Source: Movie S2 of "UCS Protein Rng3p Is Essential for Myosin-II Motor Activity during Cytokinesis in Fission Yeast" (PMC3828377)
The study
The authors use genetics, live-cell imaging and assays on purified proteins to examine how Rng3p, a protein of a myosin-binding family (UCS), relates to the function of fission yeast (Schizosaccharomyces pombe) myosins, including the cytokinesis myosin-II Myo2p.

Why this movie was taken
It compares two forms of Myo2p in an in vitro actin filament gliding assay; there are no cells in view. Full-length motors, over-expressed in and purified from fission yeast, are stuck to a nitrocellulose-coated coverslip. Left panel, labelled wild-type: normal Myo2p. Right panel, labelled myo2-E1: Myo2p with one amino acid change in the motor domain (G345R), from a mutant known to be especially sensitive to altered Rng3p function. The white lines are chicken skeletal muscle actin filaments labelled with rhodamine phalloidin; the motors themselves are not labelled. The buffer contains 1.5 mM ATP, and methyl-cellulose to limit diffusion of filaments away from the surface. Room temperature, one image every 2 s, 31 frames (about 1 min). No scale given.

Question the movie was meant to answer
How do actin filaments behave over time on surfaces coated with wild-type or mutant Myo2p?

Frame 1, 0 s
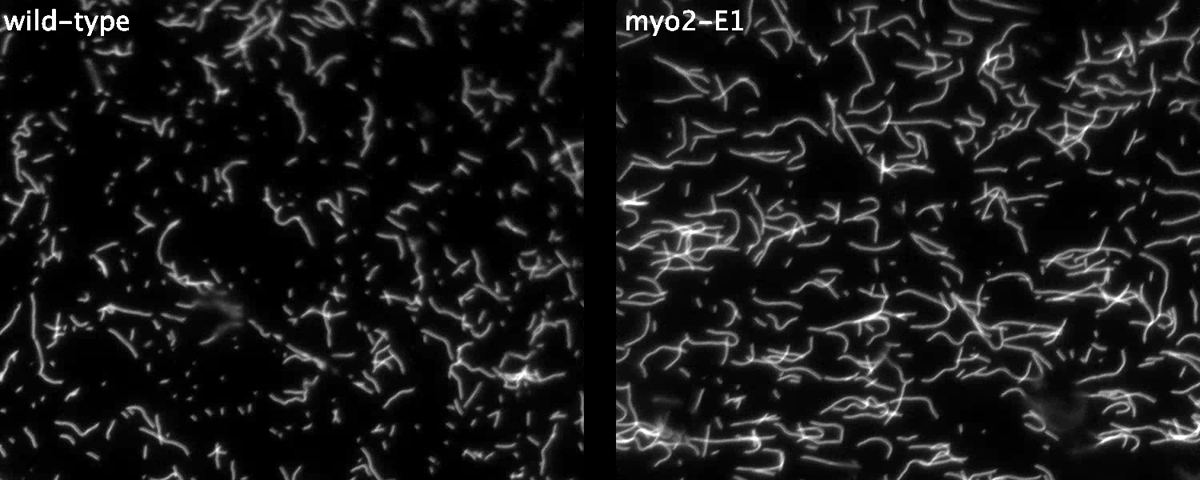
Myo2p, the myosin-II that drives the cytokinetic ring in fission yeast, has been taken out of the cell so that only its motor activity is tested. The motors, fixed to the coverslip and invisible here, should bind actin, swing their lever arms as phosphate and ADP leave, and let go when new ATP binds. Because the heads cannot travel, their strokes should push each filament along, pointed end leading. Gliding therefore reports the combined work of many heads, and the comparison asks whether the G345R change in the motor domain impairs it.

Both surfaces now hold actin in the focal plane, but methyl-cellulose also keeps filaments there, so this alone does not show that the heads are bound or cycling. On wild-type Myo2p the actin is mostly short pieces and dots, with some longer filaments that are bent or kinked. On myo2-E1 the filaments are longer, denser and often roughly parallel. Active wild-type motors pulling against stuck points may already have bent and broken filaments, while the mutant's may still lie as buffer flow left them. Uneven loading or shearing could produce the same difference, and one frame cannot show movement. The next frames must show which filaments travel.

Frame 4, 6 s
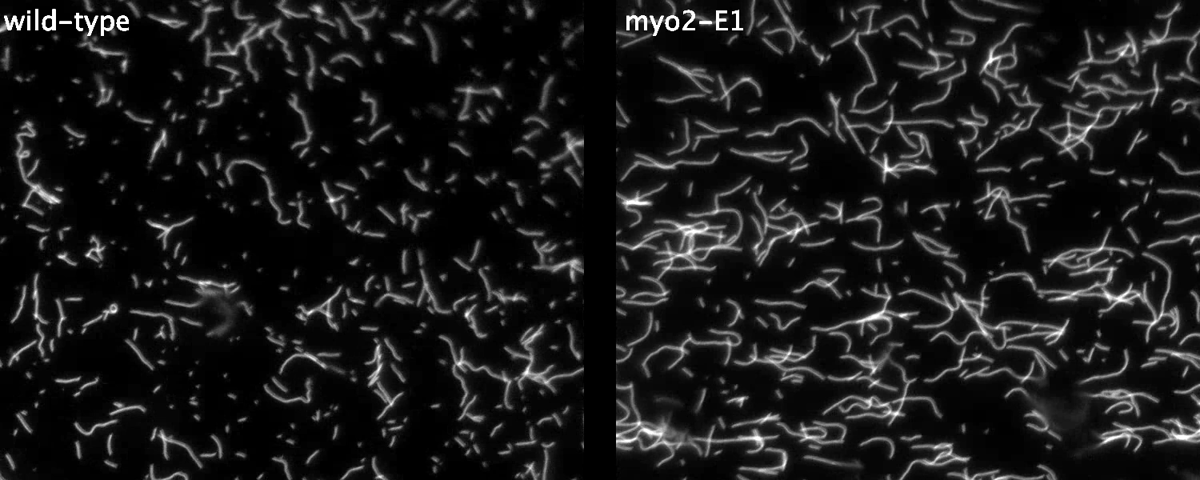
Wild-type Myo2p is pushing actin across the coverslip, whereas myo2-E1 produces no clear gliding. On wild-type motors, many filaments slide along their own length, in different directions and through bends, a little further in each frame. Drift or flow would carry them all one way, so the heads are probably cycling through ATP and stroking along each filament's polarity. Crossing filaments part and meet new neighbours, but some junctions stay put, probably where actin is tangled or held by inactive heads. One sharply bent filament seems to separate at its bend within 2 s. This favours motor-driven breakage as one source of the short pieces, although two overlapping filaments could also part this way.

On myo2-E1, almost all filaments, even short ones, keep their place and shape. They look held rather than merely confined by methyl-cellulose, which suggests heads that bind actin without moving it productively. Too few active heads, or dead ones acting as anchors, could look the same.

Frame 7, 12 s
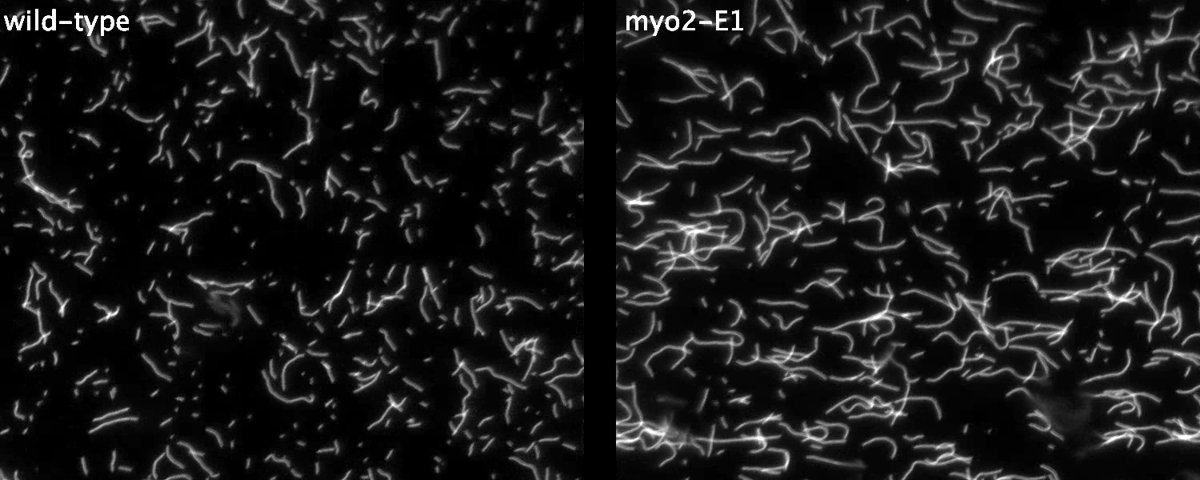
Wild-type Myo2p keeps driving steady gliding, while nearly all actin on myo2-E1 stays locked in place. Near a persistent junction on the wild-type surface, a long wavy filament draws clear of its anchor, slides along its length and straightens, as if motors pull its slack through once the tail is free. A short piece nearby glides in roughly the opposite direction, covering a broadly similar distance, so enough heads probably engage even short filaments for the stroke cycle, rather than filament length, to set the pace. A nearby cluster also disperses into separate pieces; this could be filaments sliding apart, so it does not establish breakage.

On myo2-E1, the same curves and crossings persist. Free actin, being stiff, should straighten or wriggle, so these bends imply attachment at several points. Mutant heads that release slowly or do not cycle would explain this, but denatured motors or actin stuck to nitrocellulose remain possible. A few filaments have nevertheless shifted slightly along their own length since the start, in different directions, which hints that some mutant heads can still stroke.

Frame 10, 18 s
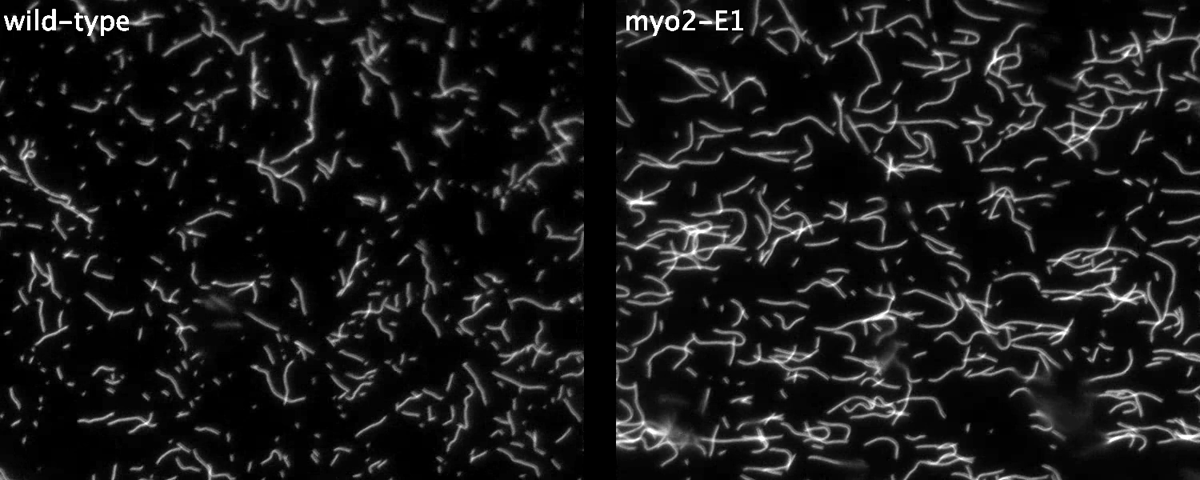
Wild-type Myo2p keeps gliding actin, and one pair of filaments now shows that each filament's own polarity sets its direction. Two long filaments that lay partly side by side slide past each other in opposite directions, each along its length, until only their ends meet by 18 s. Flow could not carry neighbours in opposite directions; heads stroking on two oppositely oriented filaments would. A nearby longer filament, a short piece and this pair advance by broadly similar amounts, again suggesting that the stroke cycle, more than length, sets the pace. Elsewhere some tangles loosen while others persist, so a few attachments still resist.

On myo2-E1, most curves, crossings and short pieces stay in place, although blurred patches, probably actin lifted out of focus, change shape. Loose actin can therefore move in this buffer, which strengthens the case that attachment holds the rest. A few attached filaments creep slowly along their own length, one following its own bend, and they head in different directions. A few working mutant heads pulling against many attachments would produce this; release of stored bending could contribute. What holds the rest, bound mutant heads, denatured motor or bare nitrocellulose, is not shown.

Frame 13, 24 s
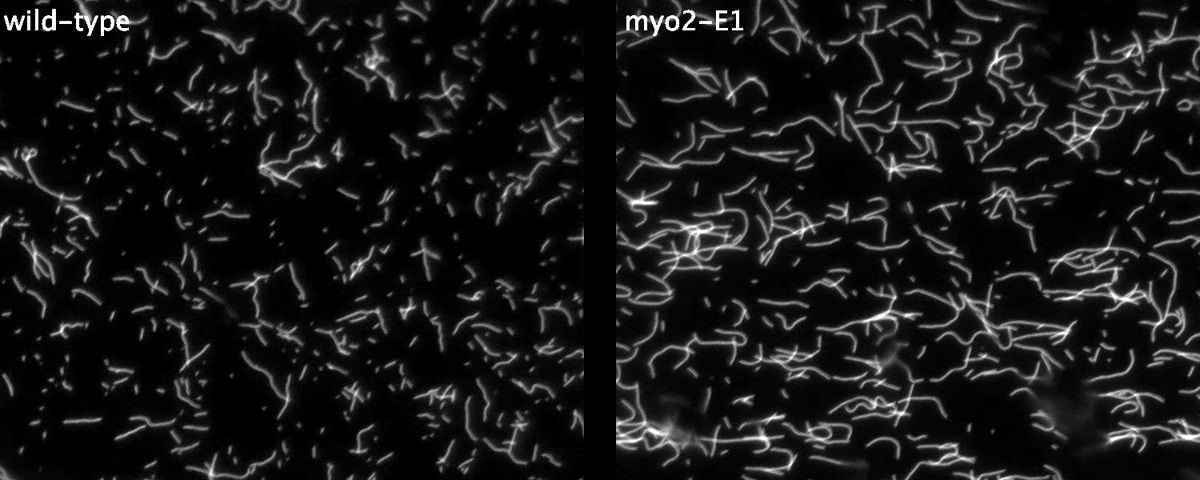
Wild-type Myo2p is now bending filaments as well as moving them, which suggests that heads along a filament keep pushing when part of it is held back. One nearly straight filament bows sharply as it advances, then partly unfolds by 24 s; another moves forward but becomes kinked. Heads behind a tangle or a non-cycling head would compress stiff actin in this way. A third filament, wavy and blurred at one end, shifts along its axis and becomes straight and sharply focused, probably as a loose end is drawn onto the surface or freed from a neighbour. Nearby, a tight hairpin gives way to two separate pieces within 2 s. This again favours breakage at a strained bend, although overlapping filaments could simply have parted.

On myo2-E1, most filaments keep their bends while the out-of-focus patches still shift. A few go on creeping lengthwise by a small fraction of their length, and one short piece swings steeply round, as if held at only one or a few points. Most mutant heads therefore look non-productive, but weak strokes by a minority working against anchors now seem as likely as heads that do not cycle at all.

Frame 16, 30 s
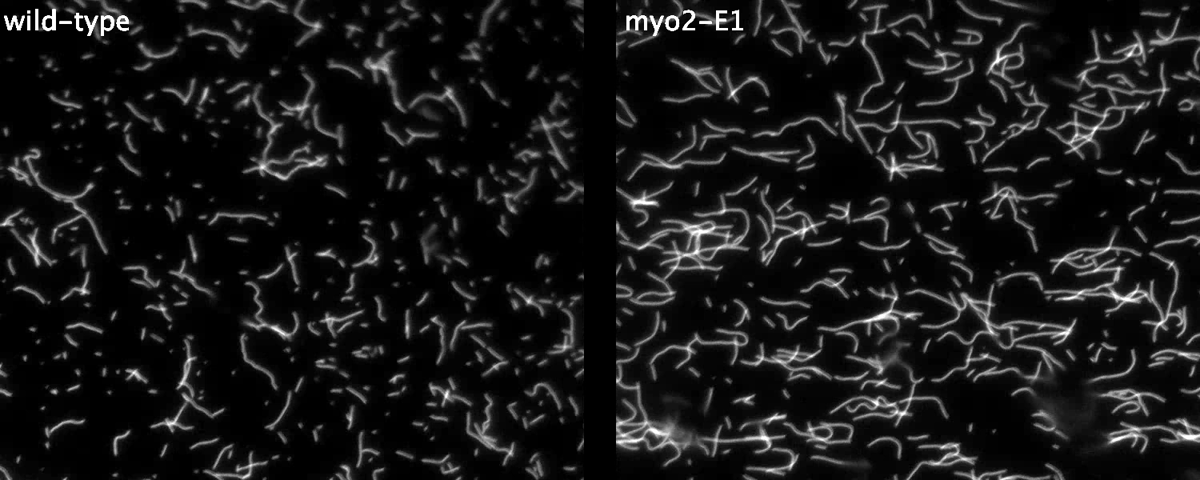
Wild-type Myo2p keeps gliding actin and also rearranges the tangles, with no obvious slowing. One wavy filament curls into a hook as it advances and is still arched at 30 s, as expected if heads behind keep pushing while the front is held. A crossed cluster comes apart more gradually: one piece leaves by 28 s, and at 30 s the rest is a blurred fan among sharp neighbours, so it has probably swung or lifted off the coverslip. Myosin-II heads typically hold actin for only part of each ATP cycle, so actin with few surface contacts could come loose this way. Elsewhere, long filaments slide into contact and make new junctions, so tangles form as well as disperse. The blur across this whole surface at 28 s is a brief loss of focus, not mass detachment.

On myo2-E1, most bends and crossings are unchanged after 30 s. A minority of filaments still creep along their own length: one has drawn its tail in by about a sixth of its length since the start, a distance that wild-type heads cover in a few seconds. Slow, weak stroking by some G345R heads would explain this, while most actin remains held.

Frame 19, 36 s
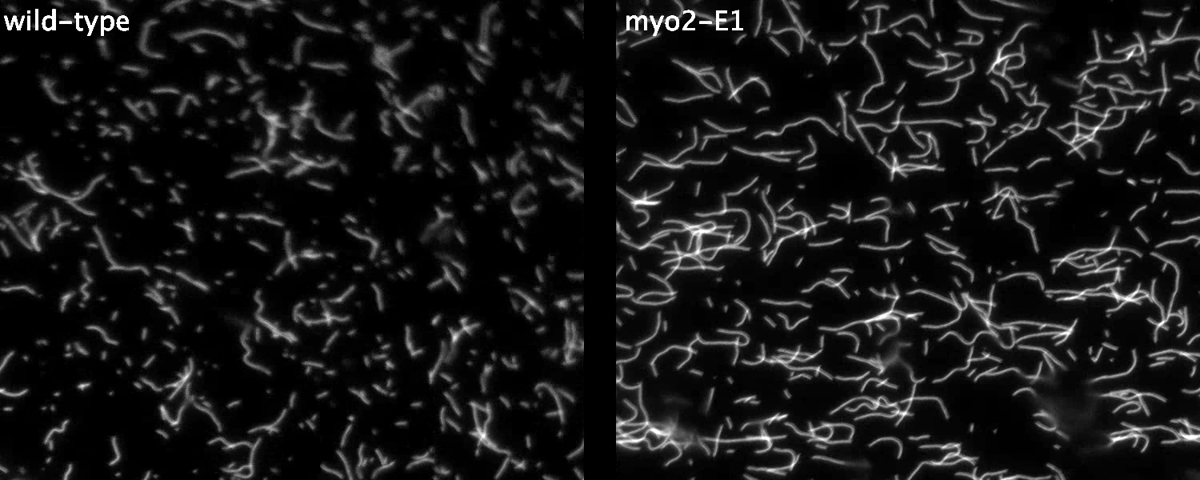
Wild-type Myo2p keeps gliding actin, and filaments leave junctions by sliding out along their own length rather than being dragged sideways. One long filament draws away from its junction, its leading part turns, and its tail is clear by 36 s. Another leaves the end of an arched filament, which stays behind as a blurred knot. Heads spread along each filament could pull it out this way once a single contact yields. A wavy filament advances with much of its wave intact, as if its tail follows the path its front took between surface-bound heads.

The blurred fan has not drifted away: it changes shape around one sharper end, so it is probably tethered there, which makes complete detachment unlikely. Broader filaments on this surface reflect lost focus, not bundling.

On myo2-E1, most bends and crossings persist in sharp focus. The few creeping filaments continue slowly along their own paths: one slides round a bend at a crossing, its front arm lengthening as its rear arm shortens. That exchange fits weak motor drive better than simple relaxation of a bend.

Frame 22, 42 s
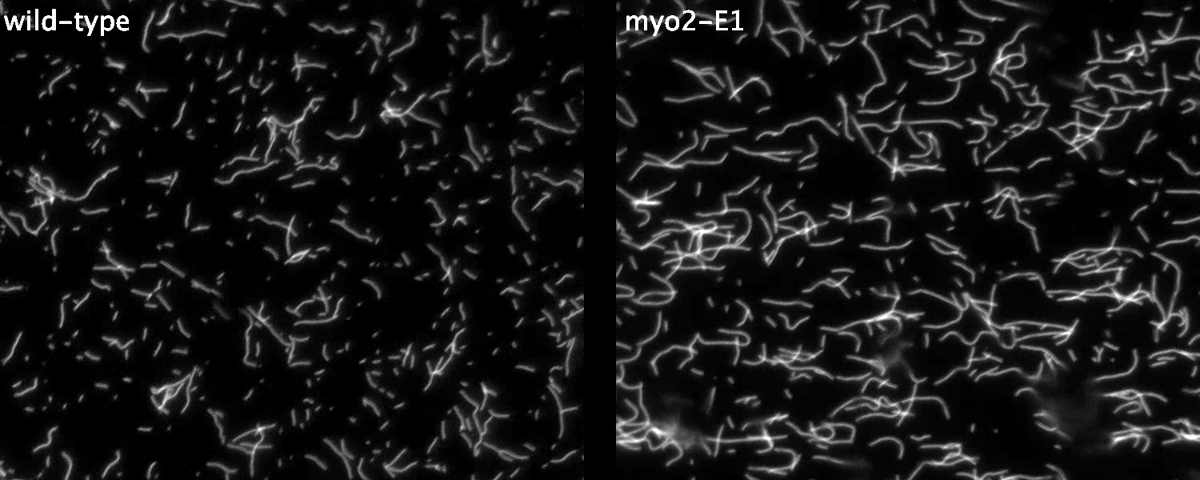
Wild-type Myo2p keeps gliding actin, and filament polarity now explains two apparent breaks better than snapping does. What looked like one bent filament at 36 s becomes two crossing filaments by 42 s, as both arms slide toward the former corner and past each other. A smaller right-angled shape does the reverse, with its arms leaving the corner by 42 s. Halves of one filament share a polarity, so motors should push one toward the break and the other away. Paired approach or paired departure instead implies two oppositely oriented filaments meeting and parting. This weakens my earlier readings of parted bends and hairpins as breakage, though it does not exclude it.

The loose fan settles back: by 40 s its tethered end is a sharp, bent filament, which then starts sliding through its bend, so heads have probably recaptured it. Some tangles reshape without releasing their actin, and one gathers a tight curl, probably because heads keep feeding filaments into a persistent anchor.

On myo2-E1, most actin keeps its bends and crossings. One bent filament now creeps along its own path at roughly a quarter of the wild-type pace, so gliding is rare and slow rather than absent.

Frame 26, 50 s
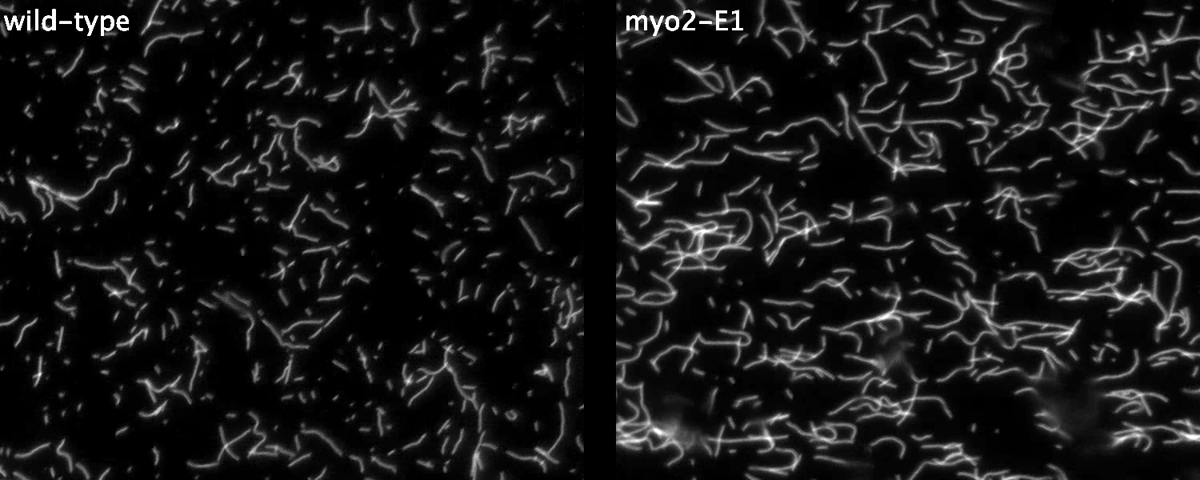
Wild-type Myo2p keeps gliding actin at a steady pace, and one crossing now shows how independent filaments can pass for a single bent one. Two crossed filaments each slide along their own length, covering roughly similar distances, until by 50 s only their tails meet and they form a sharp corner. A broken-looking bend can therefore arise without any snapping, as proposed at 42 s.

Heads also keep pushing filaments whose fronts are obstructed. Below a persistent hook, a wavy filament pulls free at its rear while its leading part kinks more sharply. Nearby, a curled filament winds into a compact loop as its tail is drawn in, and a neighbour slides into it, so anchors probably turn continued stroking into buckling and new tangles. Another filament group swings out of focus at one end, probably where few heads hold it.

On myo2-E1, almost all actin keeps its bends and crossings, while the same bent filament goes on creeping slowly past its static neighbours. A short piece also appears among held filaments at 50 s, probably landing from solution. Widespread holding with a few weakly productive heads fits best.

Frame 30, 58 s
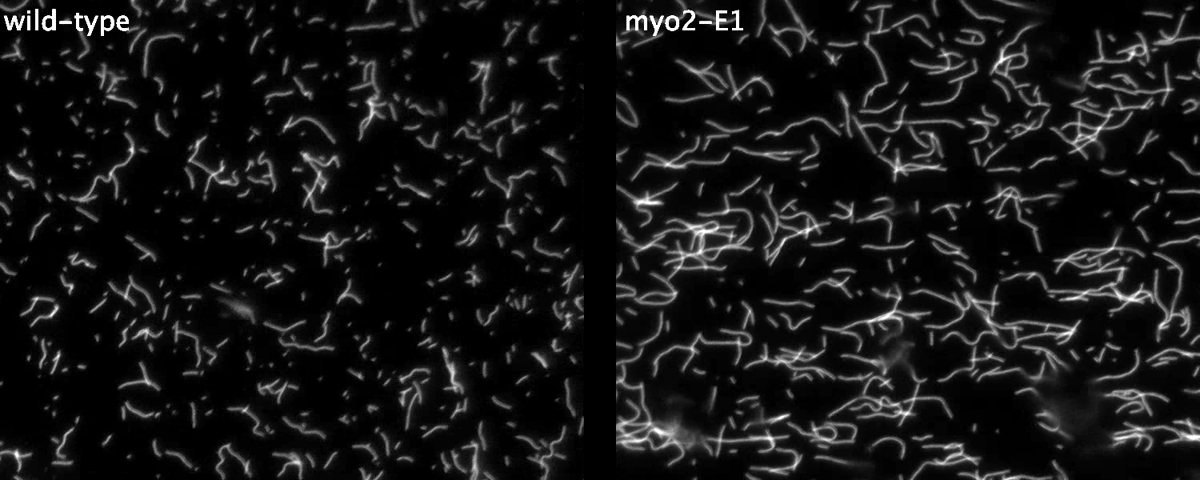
Wild-type Myo2p keeps gliding actin to the end of the minute. One almost straight filament, moving along its axis, becomes a tight zigzag by 58 s, probably because heads at its rear kept pushing after its front was caught. A longer wavy filament draws its rear out of a junction and develops a sharper kink where another filament meets it.

The blurred group noted at 50 s now proves to lie above the motors. At 56 s, when focus briefly leaves the coverslip, its separate filaments sharpen while the surface actin blurs, and at 58 s this reverses. It has stayed in nearly the same place, so it is probably tethered at one end and loose beyond the heads' reach.

On myo2-E1, most bends and crossings remain essentially as at the start, and the bent filament that was creeping has nearly stopped. The newly arrived short piece swivels without travelling, as if held near one point. The mutant surface thus holds most actin and moves little of it, but the movie cannot separate heads that bind and fail to cycle from inactive motor or too few working heads.

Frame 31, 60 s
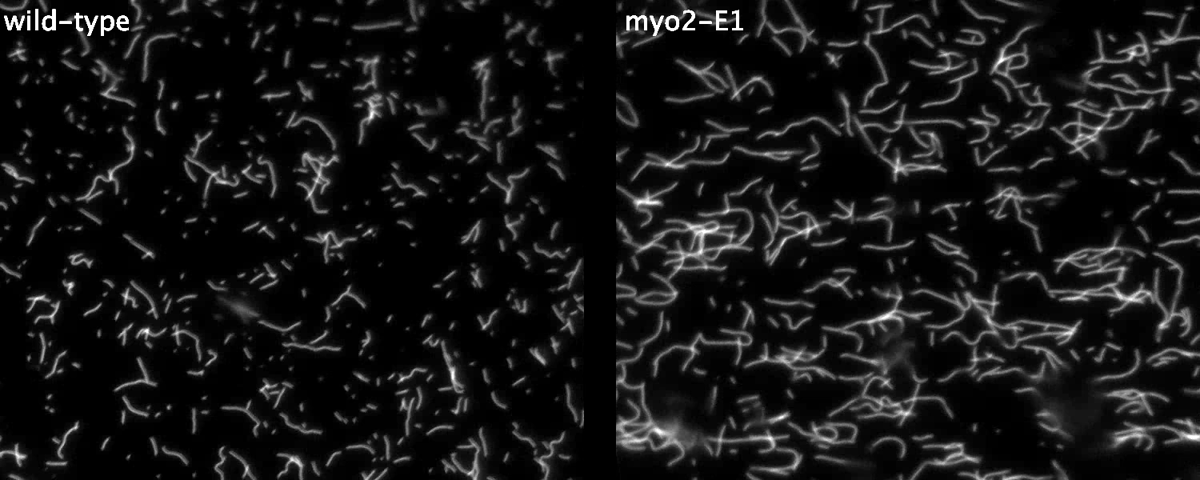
Wild-type Myo2p is still gliding actin in the last 2 s, and heads keep loading filaments that cannot advance. The zigzag from 58 s stays in place and folds tighter, as expected if its front is caught while its rear is still driven. By contrast, a long wavy filament moves on at one end and withdraws by a similar distance at the other, keeping its bends, so its tail follows the path of its front. A nearby cluster separates into three pieces. Elsewhere, a gap opens in an apparently single filament; breakage would explain it, but so would two aligned filaments parting.

On myo2-E1, nothing clearly glides in this step and nearly all bends and crossings are those of the start. Over this minute, G345R motors gave only slow creep of a few filaments where wild-type motors gave steady gliding. Impaired cycling, or a head that is poorly folded without Rng3p, could underlie this. Very low ATPase has been reported for this mutant (PMC5344676), and its heavy chain is known to be stable at the restrictive temperature (PMC5818058), so loss of the protein is unlikely. Adding Rng3p could help separate the rest.

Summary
Wild-type Myo2p heads, fixed to the coverslip, push actin filaments along their own axes, probably by repeated ATP-driven strokes. Gliding is evident by 6 s and continues to 60 s without slowing; a medium-length filament covers its own length in roughly 8 s. By 18 s, neighbouring filaments slide past each other in opposite directions, as expected if each filament's polarity, not flow, sets its course. Filaments whose fronts are held bow, hook or kink (24–36 s), wind into a loop (50 s) or fold into a zigzag (58–60 s), probably because heads behind keep stroking. Others pull free lengthwise, so tangles form and disperse, and one loosened group is recaptured by 40 s. Several apparent breaks (42–50 s) fit separate filaments crossing and parting, so my early readings of breakage remain unproven.

On myo2-E1, nearly all surface actin keeps its bends and crossings throughout, but a few filaments creep slowly along their own length. Patches above the surface still shift, so the buffer permits motion and attachment probably holds the rest. What holds it is not shown.

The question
Actin glides continuously in many directions on wild-type Myo2p, but on myo2-E1 most of it stays bound and only a small minority creeps. The movie answers the descriptive question clearly for these two surfaces. The frames at 0, 18, 30, 50 and 60 s show it: wild-type arrangements are replaced, whereas the same mutant curves and crossings recur. Both fields also drift together, by about a short filament's length on myo2-E1; this is not gliding.

The cause is answered only partly. Slow or absent cycling, misfolded motor, too few working heads or nonspecific attachment could all explain the mutant result. In another gliding assay Myo2-E1 did not attach to actin, and the mutant has been reported to have very low ATPase (PMC5344676); methyl-cellulose may help keep actin on the surface here. Rng3p's role is not tested, and one field per motor gives no measure of variability.

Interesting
1. The mutant surface is not wholly inert. At least four filaments creep lengthwise in different directions, some round their own bends; the fastest covers about a third of its length in the minute, averaging roughly a seventh of wild-type speed. I am fairly sure of the creep, less that a few working G345R heads cause it, since strained actin could also relax. Removing ATP should stop motor-driven creep, and adding Rng3p might speed it.

2. Some wild-type filaments buckle at persistent anchors, so a minority of heads may be non-cycling. I am fairly sure of the buckling, less of its cause. Blocking inactive heads with unlabelled actin, which raised the moving fraction in a muscle-myosin assay (PMC6494787), or adding Rng3p should show whether stalling falls.

3. On wild-type Myo2p, medium and long pieces glide at nearly the same rate, whereas the shortest are slower and more often stalled. Medium pieces may already engage enough heads for the stroke cycle to set the pace. Confidence is moderate, because the longest and tangled filaments were not tracked and some dots may be stuck. Varying motor density should shift the length at which speed levels off.

